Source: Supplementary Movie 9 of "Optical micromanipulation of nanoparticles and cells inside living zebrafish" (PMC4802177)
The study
The authors use optical tweezers (a focused 1,064 nm laser) to hold and move injected particles, bacteria and cells inside living zebrafish larvae, and to probe how they interact with other cells.

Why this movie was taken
To test the contact between an injected particle and a macrophage in the caudal vein. The larva is presumably Tg(mpeg1:mcherry), with fluorescent macrophages (shown yellow-orange here); injected fluorescent polystyrene particles are red (far-red dye, probably the 840 nm type). Tricaine slows the blood flow. Single-panel confocal fluorescence; the trap itself is not visible and is used to move one particle relative to the cell. No clock or scale bar is visible in the frames supplied; frame interval not stated.

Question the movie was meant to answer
How does a particle associated with a macrophage behave, relative to the cell, when it is moved with the tweezers?

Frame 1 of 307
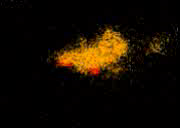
A macrophage in the caudal vein of a zebrafish larva, presumably marked by mCherry under the mpeg1 promoter, sits with injected polystyrene particles at its edge. In zebrafish larvae, macrophages in this vein, together with scavenger endothelial cells, are known to clear foreign particles from the blood. A macrophage binds a particle through surface receptors such as scavenger receptors, then pushes actin-driven membrane around it and closes it into a phagosome. Polystyrene quickly picks up plasma proteins, which probably help the receptors grip.

The tweezers will pull on one particle to test that contact. A loose particle should come away freely, a tethered one should stretch the membrane or spring back, and an engulfed one should move only within the cell or drag it along.

At the start, the macrophage is elongated, with a broad end and a tapering end, a shape typical of a cell spread on a surface, probably the unlabelled vessel wall. Two particle signals lie along the same margin, one at the tapered tip and one midway along the body. They overlap the cell's edge, so they are associated with it, but a single optical section cannot tell bound from engulfed. Fainter mCherry signal beyond the broad end may be a second macrophage or an out-of-focus extension.

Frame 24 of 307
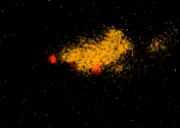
The macrophage's tapered tip gives up a particle without the cell being dragged along, so this particle was probably not held deep in the cytoplasm. The particle first shifts to the very end of the tip, where the mCherry-labelled cytoplasm narrows toward it and stays in contact. It then moves outward until a dark gap separates it from a blunter cell end. The tweezers are the likely cause, although slow flow acting on a loosely held particle could look similar.

The narrowing followed by blunting suggests that the particle drew out a little membrane, which then relaxed. The gap does not prove release: a membrane tether contains so little cytoplasm that its mCherry could be undetectable. Whether the particle springs back will help tell these apart.

The mid-body particle stays at its place on the margin. A dimmer signal remains near the tip, so the single tip particle noted earlier was probably at least two.

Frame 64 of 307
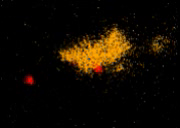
The macrophage lets the particle travel several particle diameters from its tip, with no recoil and no visible drag on the cell body. The particle's path is steady and oblique to the cell's long axis. It also stays in focus, which fits the tweezers guiding it better than free drift, although slow flow could contribute.

Any link that remains must therefore be thin and compliant. Membrane tethers pulled from other cells can lengthen a long way at nearly constant force, because the cell feeds in spare membrane, so distance alone does not prove detachment. Letting the particle go would be the better test.

The tip alternates between pointed and blunt without bending toward the particle, which weakens my earlier reading that its narrowing and blunting showed membrane being drawn out and relaxing.

The mid-body particle and the dimmer signal near the tip keep their places on the cell. They may be bound or engulfed, but they have not visibly been pulled, so their hold remains untested.

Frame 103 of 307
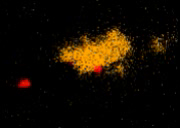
The macrophage shows no response as the particle reverses course, moving back toward it by about a particle diameter, pausing, then travelling outward past its earlier position. The return is slow and small, it does not point directly at the tip the particle left, and a wide gap remains. That is unlike the quick recoil expected if a taut tether overcame the trap. Steering by the tweezers probably explains both directions, although a weak elastic pull or fluctuating slow flow could also give a brief return.

The cell neither follows the particle nor extends a process toward it. Its tapered end does thicken slightly, with mCherry signal behind the tip rising by roughly 15% while the main body stays constant, so a little cytoplasm may be moving into that end. Any remaining link transmits too little force to deform the body visibly. A long, soft tether is still possible, but complete detachment fits equally well.

The mid-body particle and dim signal near the tip keep their places. Late in the interval the moving signal abruptly becomes about half as large again in area and brighter, and stays so while almost stationary, so motion during scanning is not the cause. A second free particle has probably fallen into the same trap, although a change of focus is possible.

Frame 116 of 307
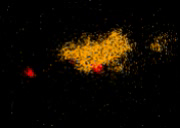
The particle now jumps part of the way back toward the macrophage, its fastest movement so far. It first holds still far from the cell. Its enlarged signal then returns abruptly to the size of a single particle as it shifts slightly sideways, and it next covers nearly two particle diameters in two scans. If two particles had been sharing the trap, one has now escaped, as might happen when the trap is moved or interrupted; a change of focus is the alternative.

A tether under tension should draw the particle along a line to its anchor. Once it moves inward, the particle runs within about 30 degrees of the line to the tip, so a retracting tether fits. A trap steered back toward the cell would give the same path, and the authors' caption that best fits this scene describes a particle moved repeatedly against a macrophage. Steering is therefore the likelier cause, with elastic recoil as a possible contribution if the trap lost its hold for a moment.

The cell body and the particles still on it stay put. A few mCherry specks lie between particle and tip, but they are no stronger than the noise, so nothing visible joins the two.

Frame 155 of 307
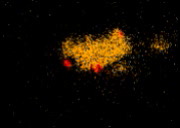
The macrophage has the particle brought back to its tip, most likely by the tweezers: the authors' matching caption says a particle is moved repeatedly against the cell. The particle comes back over several diameters to the lower edge of the tip, heading almost straight for the site of the dim signal. After one more large step it pauses, then advances at about the same average pace as on its first outward trip. That is what a steadily moved trap would give, and it shows no clear elastic recoil. A soft tether being reeled in cannot be excluded. No tip process reaches out for the particle.

The macrophage's tapered end meanwhile becomes blunter, leaving a shallow notch on its lower side where the particle comes to lie.

The macrophage also apparently captures a second particle. A dim one appears beyond the broad end, and soon afterward one sits on that end and stays, suggesting quick adhesion. If flow brought it, the returning particle is moving roughly against that flow, which weakens passive drift as the explanation.

The mid-body particle holds its place, while the dim signal near the tip fades from view, probably by leaving focus.

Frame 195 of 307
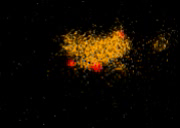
The macrophage reshapes its tapered end beside the parked particle. A lobe of mCherry-labelled cytoplasm rises on the side of that end facing away from the particle, while signal at the old tip falls by about half. The main body keeps its brightness and the total labelled area hardly changes, so the cell is probably shifting cytoplasm within itself, as a crawling macrophage does when one protrusion retracts and another grows. Contact with the particle may have prompted this, but the change began gradually and could be ordinary movement or a tilt in depth.

The particle rests just outside the labelled cytoplasm for more than half of this interval, then moves about half its diameter toward the mid-body particle and stops in the notch under the changing end. A taut tether released from the trap should not pause like this. The wait and short step could reflect steering by the tweezers, or a weak adhesion or slack tether being taken up. No mCherry-filled cup wraps the particle, although a thin, actin-rich cup might be too faint to see, and closeness alone does not show binding.

The particle on the broad end stays there despite flickering, which supports adhesion or uptake. The mid-body particle also holds, still untested by any visible pull.

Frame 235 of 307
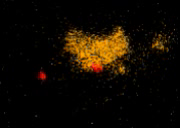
The macrophage again lets the particle go without deforming, so the time spent beside its tip did not produce a grip strong enough to resist the pull. The particle stays at the margin for about half the interval, then travels outward, obliquely away from the cell, by roughly four of its diameters. A rest followed by a sustained departure fits the tweezers pulling a second time, although a change in slow flow could contribute. The tip does not stretch after it, and no mCherry-labelled strand spans the gap. A thin membrane tether that lengthens at low force remains possible, and whether the particle comes back once more will be informative.

The particle on the broad end fades almost in place, over the cell, until it is no longer visible. It has probably moved out of the optical section, perhaps carried by the cell; uptake alone should not dim its dye. My earlier case for its firm adhesion is therefore weaker. The mid-body particle remains in place.

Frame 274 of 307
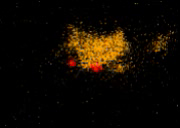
The macrophage has the particle brought back a second time, and over the same period it begins to put out a faint, thin process from the lower corner of its blunted end. The particle first moves a little over one diameter further out, is held still, then reverses and covers about five diameters back to the cell's lower margin, between the tip and the mid-body particle. It roughly retraces its outward line and stays in focus. Its return steps are no larger than its outward ones and the first is not the largest, so there is no sign of the recoil expected when a stretched tether is let go. A steered trap explains the hold, the reversal and the pace more simply, although a slack or very soft tether could still be attached.

The process is weak: its mCherry signal rises by about half from the start of the interval, while a matching place outside the other corner stays faint. It slants outward on the side where the particle was held, nearly alongside the particle's return path, but its labelled part does not reach the particle. It could be a filopodium or narrow protrusion exploring that side, membrane drawn out by the earlier pull, or cytoplasm coming into focus.

The main cell body and mid-body particle hold still.

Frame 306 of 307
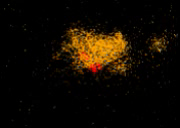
The macrophage now has the particle inside its own outline for the first time since the pulls began, most likely because the tweezers press it there; the authors' matching caption describes feeding a particle to a macrophage. The particle crosses the lower margin and moves inward by nearly two of its diameters, fastest at first and then almost stopping, and it ends with mCherry-labelled cytoplasm on all sides.

The cell takes some part in this enclosure. The faint process on the outer side of the particle brightens further and broadens, so labelled cytoplasm now lies beyond the particle as well as behind it. The slowing could mean that the particle has met resistance inside the cell or that the trap has stopped. Rearward actin flow is an alternative to pushing: in fibroblasts it carries a bead placed on the cell's edge inward over the surface (PMC5299216).

Uptake is not shown. No distinct cup is visible, and the mCherry has no clear gap at the particle as a large phagosome would give, so the particle may lie above or below the cell within the section's thickness. Mouse macrophages close antibody-driven cups in 2-3 minutes but sink some complement-coated particles over 10-25 minutes (PMC7948798), and without a clock neither can be excluded.

The mid-body particle and main body stay put.

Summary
Macrophages clear foreign particles by binding them through surface receptors, then wrapping them in actin-driven membrane. At frame 1, an mpeg1:mCherry macrophage (presumed label) carries particles at its tapered end and mid-body. By frame 24 one tip particle separates from the labelled cytoplasm, and by frame 64 it lies several diameters away, without dragging the cell. It moves back a little and out again by frame 103, then returns to the cell's edge between frames 116 and 155. It rests there, leaves again in the second half of frames 195-235, returns by 274, and ends within the cell's outline at 306. The tweezers probably drove all these trips: the authors' caption that fits this scene describes a particle displaced, moved repeatedly against a macrophage and fed to it. The mid-body particle keeps its place throughout. The macrophage itself slowly blunts its tapered end, raises a lobe on the far side, and late in the movie extends a faint process on the side where the particle was held.

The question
The movie answers partly. The particle can be moved several diameters from the macrophage and back without visibly dragging it (frames 24-155 and 195-274), so it was not firmly held inside, and the cell is probably anchored; in the authors' companion Movie 7 a rounded macrophage is itself moved by the trap. The second return is no faster than the outward trip, and the first continues at the outward pace after one quick jump (frames 113-118), so most of the motion looks steered, not recoiling. A tether is neither shown nor excluded: in the authors' brightfield Movie 10 a thin nanotube joins a pulled particle to the vein wall, but such a tube would hold too little mCherry to show here. The trap's position and on/off times are not shown, and slow flow may contribute. Frame 306 fits feeding but does not show engulfment, because one optical section cannot place the particle in depth.

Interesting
First, the macrophage reshapes while the particle is handled. Its old tip withdraws and a lobe rises (mainly frames 155-235), then a faint process grows (235-306) alongside the particle's return path. I am sure of the outline change and fairly sure of the process, but not that the particle caused either. Depth series with an actin reporter, in cells touched and not touched by a particle, would test this.

Second, the mid-body particle stays at the margin while the tip particle comes and goes. It may be engulfed or more firmly bound, or simply not pulled. Its position is clear, its state is not. Trapping it with the same force, with a membrane or phagosome marker, would tell.

Third, a particle appears on the broad end soon after frame 123 and is gone by 235. The cell could have captured it and moved it out of focus, or lost it. I am confident it appears and disappears, but not that it adhered. Fast volumetric imaging, comparing particles coated with plasma proteins or a non-stick polymer, would test capture.

